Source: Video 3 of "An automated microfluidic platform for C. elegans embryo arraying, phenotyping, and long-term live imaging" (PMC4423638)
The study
The authors build a PDMS microfluidic chip, sealed to a glass coverslip, in which C. elegans are cultured in a chamber and their embryos are moved to an array of small incubators for imaging. Liquid is driven by external syringe pumps and outlet valves; there are no valves on the chip.

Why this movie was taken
It illustrates the optional "washing step", meant for adjusting the number of worms in the chamber. The text describes M9 buffer injected for a few seconds at 1 to 5 µL/s between the worm inlet and one outlet; the exact rate and direction used in this recording are not stated. Single transmitted-light view, no fluorescent marker; strain and worm age are not stated. The square is the culture chamber, bordered by channel arrangements described in the paper as worm injection (top), worm synchronization (bottom), E. coli/drug delivery (left) and egg transfer (right), assuming the movie has the same orientation as the figure. Printed clock 0.0 to 14.4 s; scale bar 200 µm.

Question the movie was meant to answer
How do the worms in the chamber respond to the washing step, and over what time?

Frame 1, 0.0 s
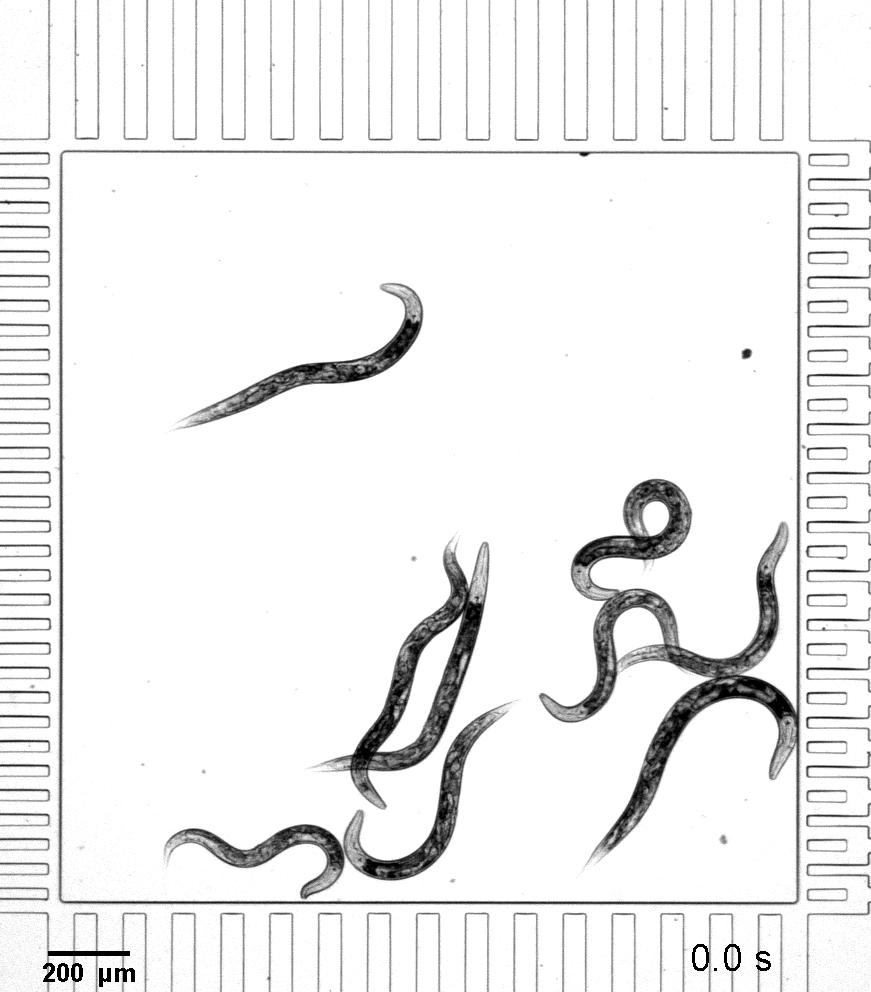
Nine *C. elegans* share a liquid-filled chamber about 1.8 mm wide, each a muscular tube pressurised inside an elastic cuticle. Motor neurons contract dorsal body-wall muscle while relaxing ventral muscle, then the reverse. Stretch feedback helps pass the bends along the body, and the worm gains thrust by pushing against fluid or walls. The washing step sets this self-propulsion against drag from flowing M9. It may also stimulate the worms, since touch receptor neurons and other mechanosensory cells can trigger reversals or faster movement, so the test is whether the worms hold position, re-orient or are carried off.

At the start the worms look healthy and actively postured. Smooth bends run along their bodies, one is coiled nearly into a loop, and none is rod-straight or limp. Their clear, blunt heads house the pharynx, the dark gut behind probably holds granules, fat and food, and the tails taper to fine points. At roughly 0.8 mm long with no clear row of eggs, they are probably late larvae or young adults.

Eight lie in the lower half, several crossing, so the chamber is deep enough for bodies to overlap. This could reflect earlier flow, loading or chance; a single frame shows neither swimming nor whether flow has begun.

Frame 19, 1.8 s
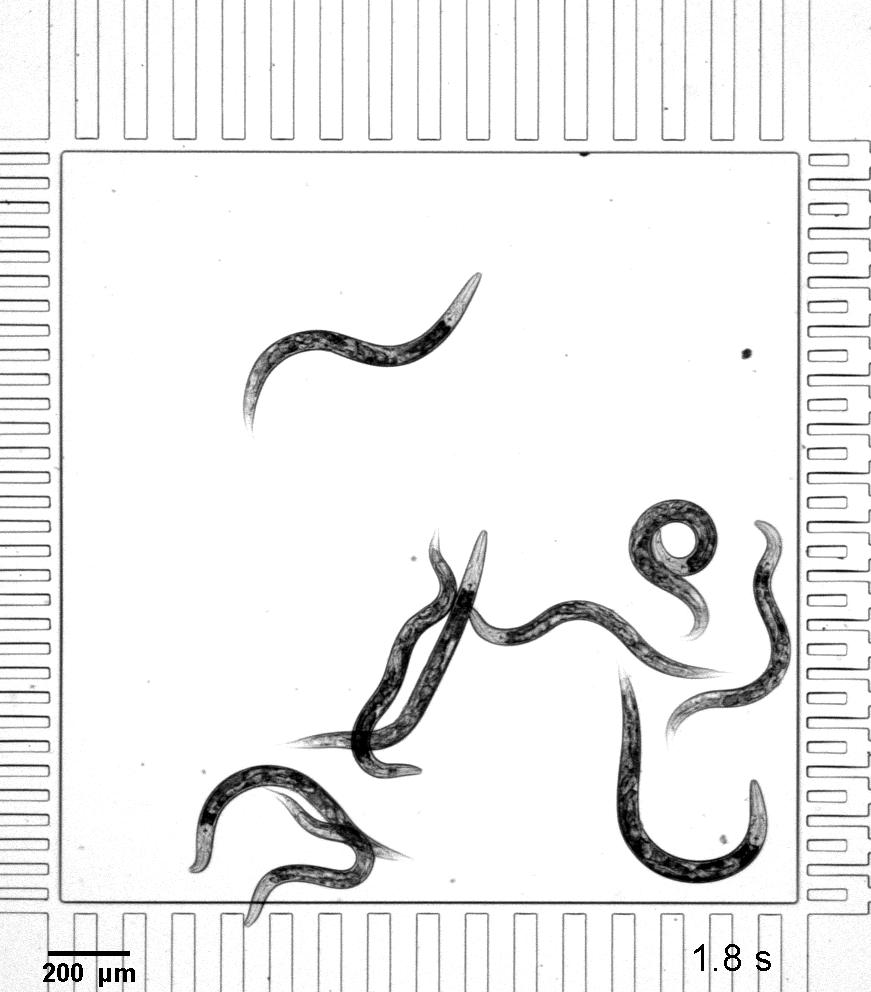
Seven of the nine worms are actively swimming, and nothing yet suggests a current carrying them. They move on different headings, each roughly following its own head: the isolated worm edges one way, while the arched worm and a bottom swimmer go the other. A strong common flow would have displaced them together.

The isolated worm and the one at lower right alternate deep C-shaped bends, returning to similar postures after about 0.9 s. That suggests roughly one cycle per second, below the nearly 2 Hz typical of adults thrashing in buffer, though irregular strokes make this a rough estimate. Motor circuits are evidently switching dorsal and ventral muscle rapidly.

The looped worm opens partly, then winds into a tight ring within about 0.3 s, a deep bend that could reorient it. The crossed pair bend little beyond one head, perhaps pausing or constrained by contact. Two swimmers' heads briefly cross the chamber outline, so this edge apparently does not fully seal out a head.

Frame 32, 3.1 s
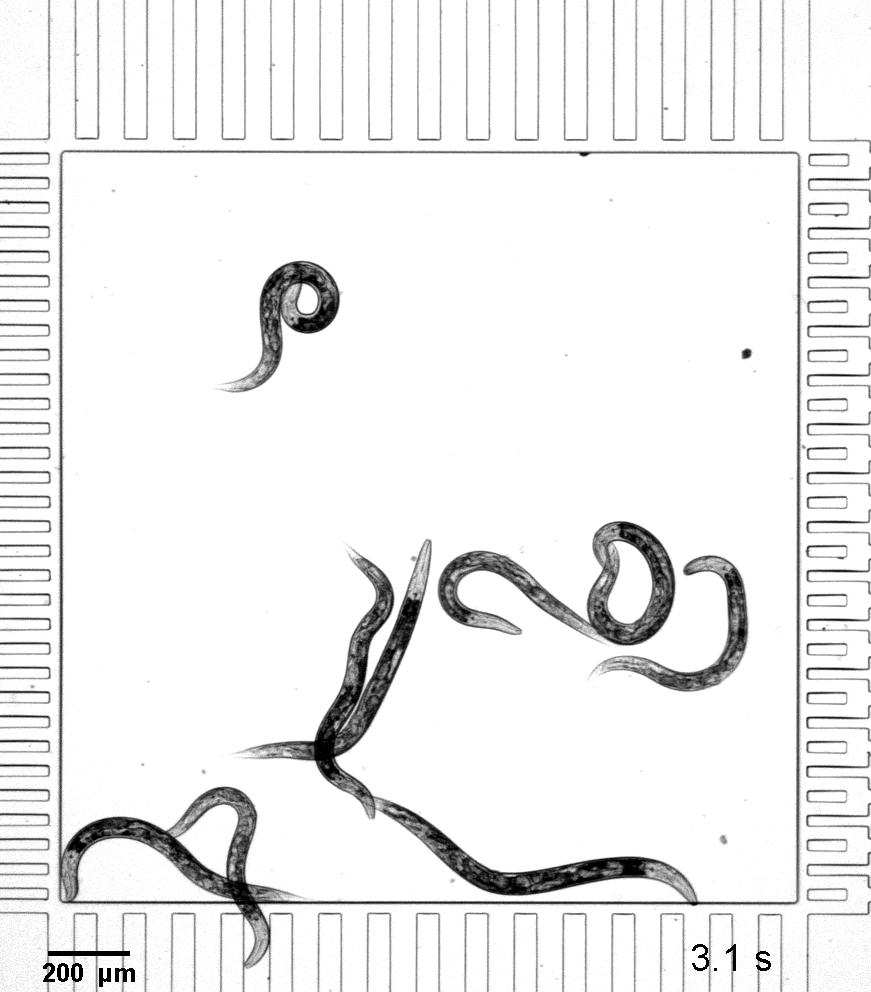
The M9 current now appears to reach the worms, adding a shared sideways drag to their swimming. From about 2.5 s, bodies on different headings begin shifting, at increasing speed, toward the side whose long parallel slits resemble the chip's egg-transfer channels. The crossed pair gives the clearest evidence: both are carried about 0.14 mm with little change in posture, so their own strokes are unlikely to explain it. The lower-right worm also goes tail-first, despite bending vigorously. Specks that stay put are probably stuck to a surface.

The motor circuits keep running as the worms drift. One bottom swimmer repeats its arched posture about every 0.65 s, roughly 1.5 Hz, faster than the earlier estimate for other worms. Its own heading probably adds to the drift, and it reaches the side wall. The isolated worm curls its head inward into a coil, but this bend begins around flow onset and another worm coiled earlier, so it is not clearly a mechanosensory response. Another worm's head now extends farther past the chamber edge.

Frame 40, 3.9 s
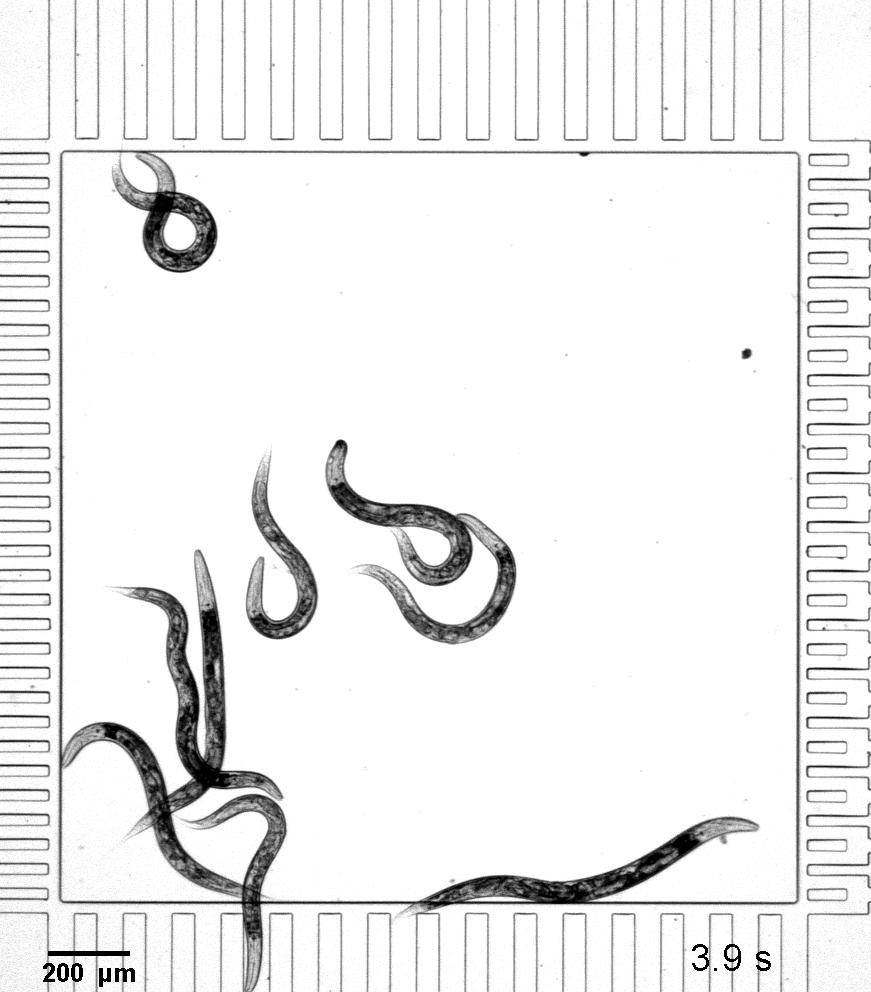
The current now outpaces the worms' swimming in open fluid: the S-shaped swimmer, looped worm and right-hand C-shaped worm each travel about 0.5 to 0.6 mm toward the presumed egg-transfer side in 0.8 s, and the crossed pair about 0.3 to 0.5 mm. The C-shaped worm hardly changes posture, so drag must carry it. The isolated worm is swept diagonally into a corner, still coiled, as its head slides out across its body.

Walls protect others. One worm undulates along the bottom wall and advances about 0.1 mm the opposite way, probably helped by slower flow there and by a surface to push against. Another extends its head into a gap between posts and holds position, probably anchored. The crossed pair swings round because its upper end moves farther than its crossing point, consistent with slower flow near the wall or contact with neighbours.

Motor circuits remain active: the looped worm unwinds head-first, and the side-wall worm sweeps its head up the wall. These movements do not establish a shared mechanosensory response.

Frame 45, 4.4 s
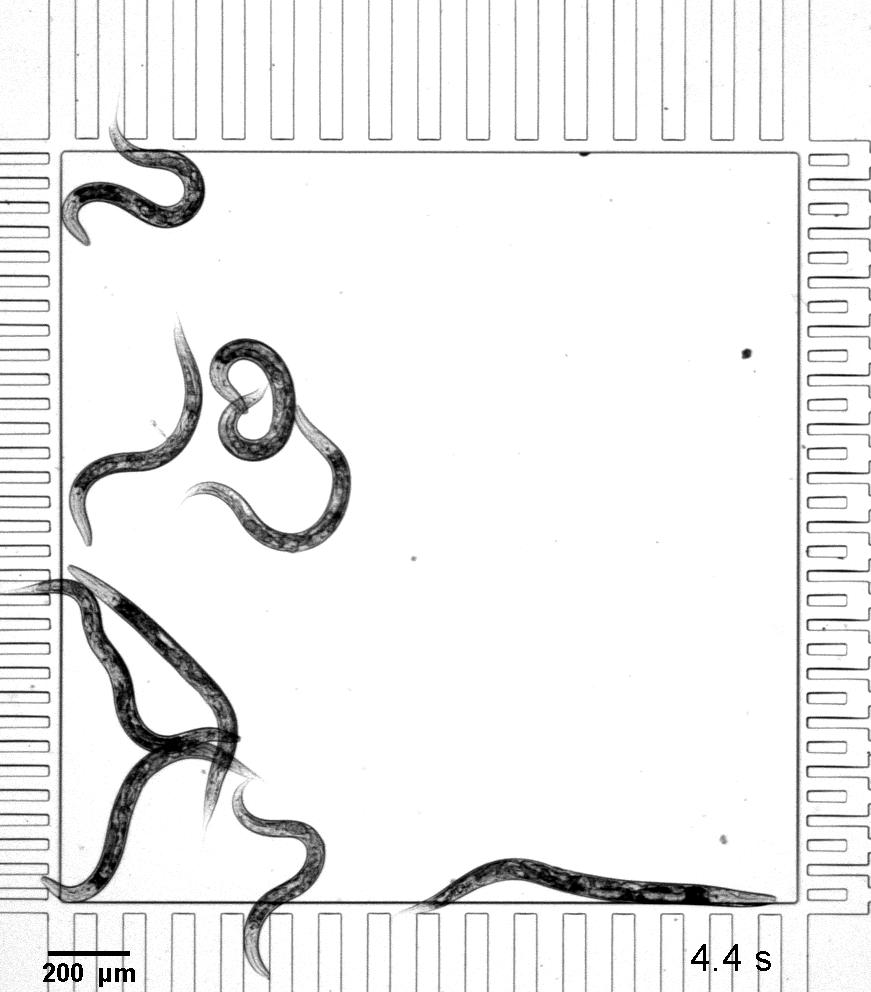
The M9 current still carries worms in open fluid, now also toward the presumed worm-injection side. The C-shaped worm travels diagonally about 0.5 mm in 0.5 s, again with little change in posture. Drag therefore sets its path, although the outlet remains uncertain.

Locomotor muscle keeps working during transport. The S-shaped worm swings its head from one side to the other, a large bend reversal, while the looped worm curls head and tail inward and closes into a ring again. The corner worm does the opposite, opening its coil as its head slides free. With tightening and loosening happening together, there is no shared withdrawal response.

Walls and gaps keep shaping the outcome. The corner worm's tail lies in a post gap, probably helping hold it, and another worm's head stays lodged in a lower gap. The side-wall worm noses down into the corner, its body following. The crossed pair's leading ends reach the side wall, one tail entering a channel, while the other worm's trailing tail swings the opposite way, suggesting rotation by uneven drag and contact.

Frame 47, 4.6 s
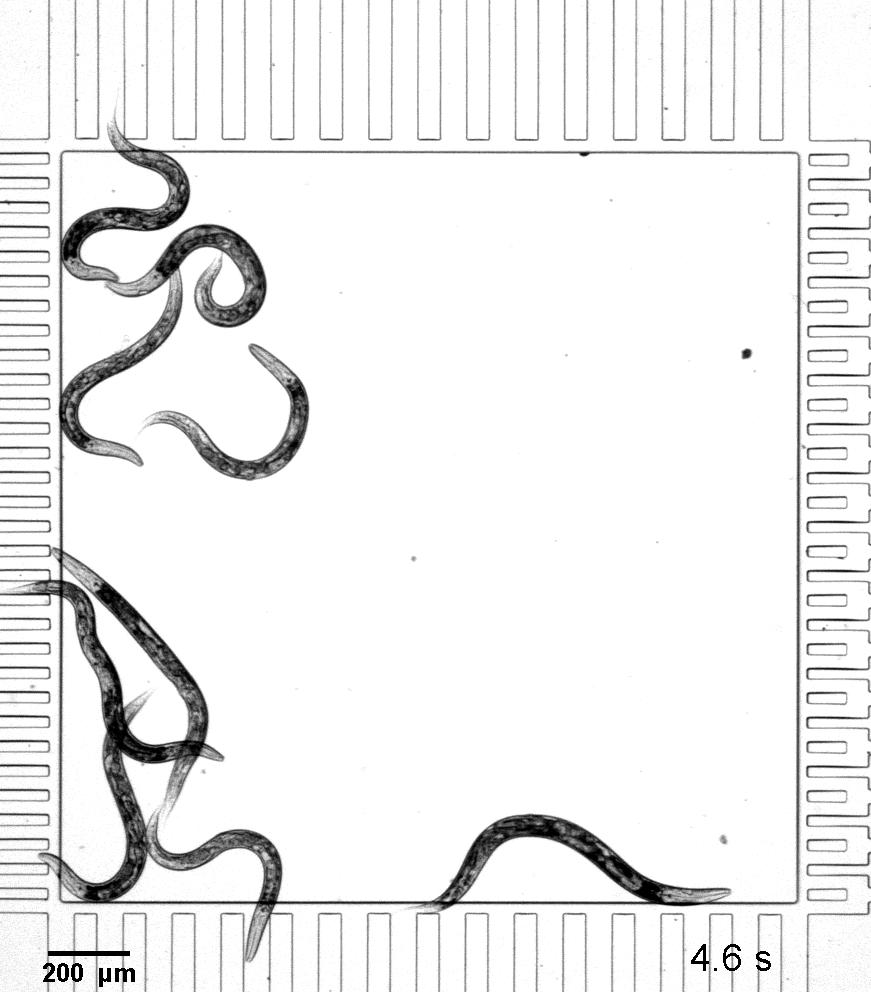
The current keeps carrying the unanchored worms, turning more toward the presumed worm-injection side as they near the side wall. The C-shaped worm travels about 0.2 mm in 0.2 s, roughly 1 mm/s as before, and holds its curve. The looped worm is swept about 0.3 mm, mostly along the wall.

Motor circuits still switch bends quickly during transport. The looped worm uncurls head-first while its tail stays hooked, so this ring lasted only a moment, more like a deep swimming bend than a sustained defensive coil. The S-shaped worm and the corner worm both sweep their heads away from the side wall. Flow or wall contact may assist these swings.

Anchored worms bend around their held ends. The corner worm's tail stays in its gap, and the two lowest worms near the side wall swing their free tails while their heads remain in gaps. The bottom-wall worm's head draws back about 0.1 mm as its arch rises, with its tail fixed, so it is bending or buckling rather than drifting.

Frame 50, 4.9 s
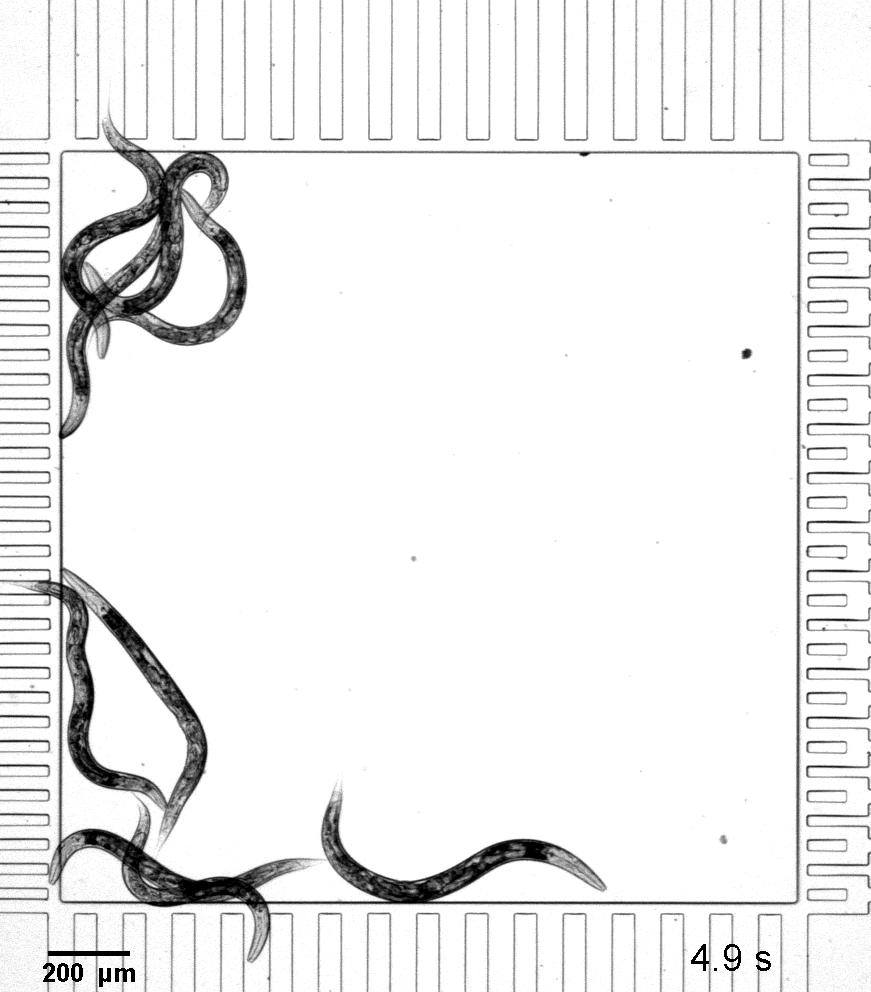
The current is now packing the free worms together against the corner between the presumed egg-transfer and worm-injection sides. The C-shaped worm is carried 0.3 to 0.4 mm, still near or just above 1 mm/s with its curve largely kept, until it overlaps the looped worm and its neighbours. The tail-held corner worm and the chamber edges probably block onward transport.

The bottom-wall worm loses its hold: its tail lifts free after 4.7 s and curls upward, and the body travels tail-first toward the egg-transfer side at about 0.9 mm/s. Tail contact had therefore probably helped it resist drag, so wall shelter was temporary.

Bending persists in the crowd. The S-shaped worm swings its head back to the side wall within 0.3 s, as expected from continuing dorsal–ventral alternation. The lowest side-wall worm, with its head near the wall, swings its tail down and away from that wall. The crossed pair uncrosses as one head sweeps downward. Active bending, local flow and contact could all contribute, and no shared escape response appears.

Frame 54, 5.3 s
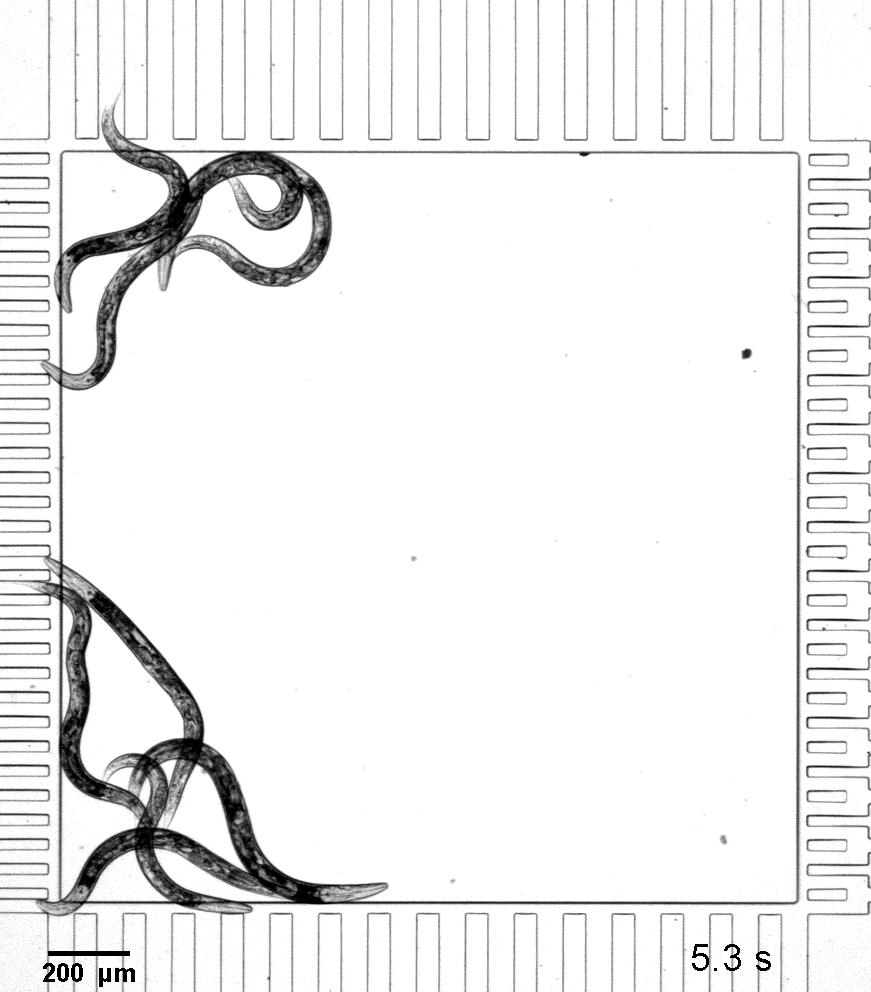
The current still outweighs swimming, but its effect now differs around the chamber. The released bottom-wall worm is carried tail-first by about 0.55 mm toward the presumed egg-transfer side, averaging roughly 1.4 mm/s, until its tail overlaps the lower group. During that ride its head swings up from the wall and back down in about 0.4 s. Its motor circuits are therefore probably still alternating rapidly, though drag may assist the stroke.

The upper cluster loosens rather than packing tighter, so that corner was not an end point. The C-shaped and looped worms shift about 0.2 mm along the worm-injection wall, away from the egg-transfer side, while the S-shaped worm moves up the side wall and noses into a gap. A turning or recirculating current could explain this, as could active bodies pushing against one another.

Head anchoring is reversible: one lowest worm's head slides largely out of its gap as its tail curls upward, whereas the longer side-wall worm's head enters one slightly.

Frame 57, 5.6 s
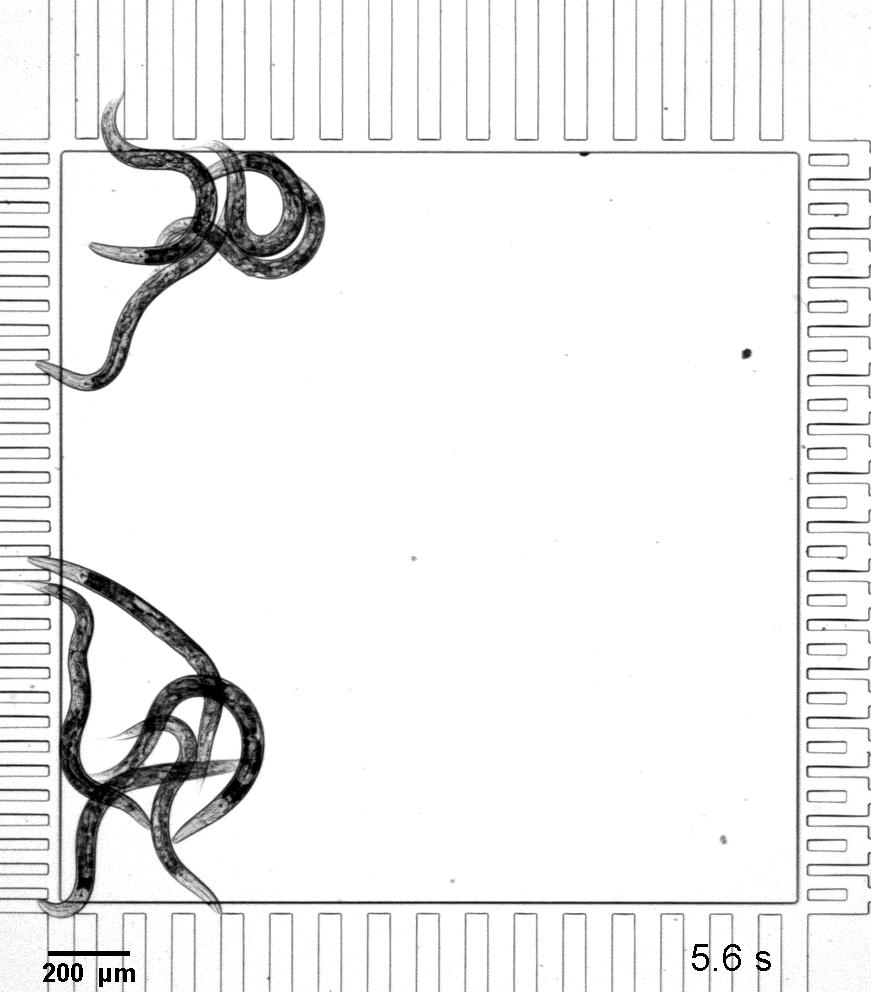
Transport has nearly stalled, and active bending now accounts for most of the movement. The released bottom-wall worm, recently carried at roughly 1.4 mm/s, no longer advances steadily tail-first. Instead its head sweeps about 0.5 mm inward and its straightened front half folds into a deep horseshoe within 0.3 s. Body-wall muscle along the inner curve is probably contracting while the opposite side relaxes. Crowding or weaker flow could explain the stop.

Held worms pivot about their fixed ends. With its head kept in the lower corner, one worm swings its tail about 0.3 mm up from the bottom wall. The upper corner worm does the reverse: its tail stays in its gap while its head lifts off the side wall, away from the presumed egg-transfer side, so drag that way cannot be overwhelming there. Beside it, overlapping bodies wind into nested loops, while two worms edge their heads farther into side gaps. These gaps measure about 33 µm against a worm width of about 55 µm, so they can hold a tapered head or tail but probably not admit a whole body. The differing movements still show no common withdrawal.

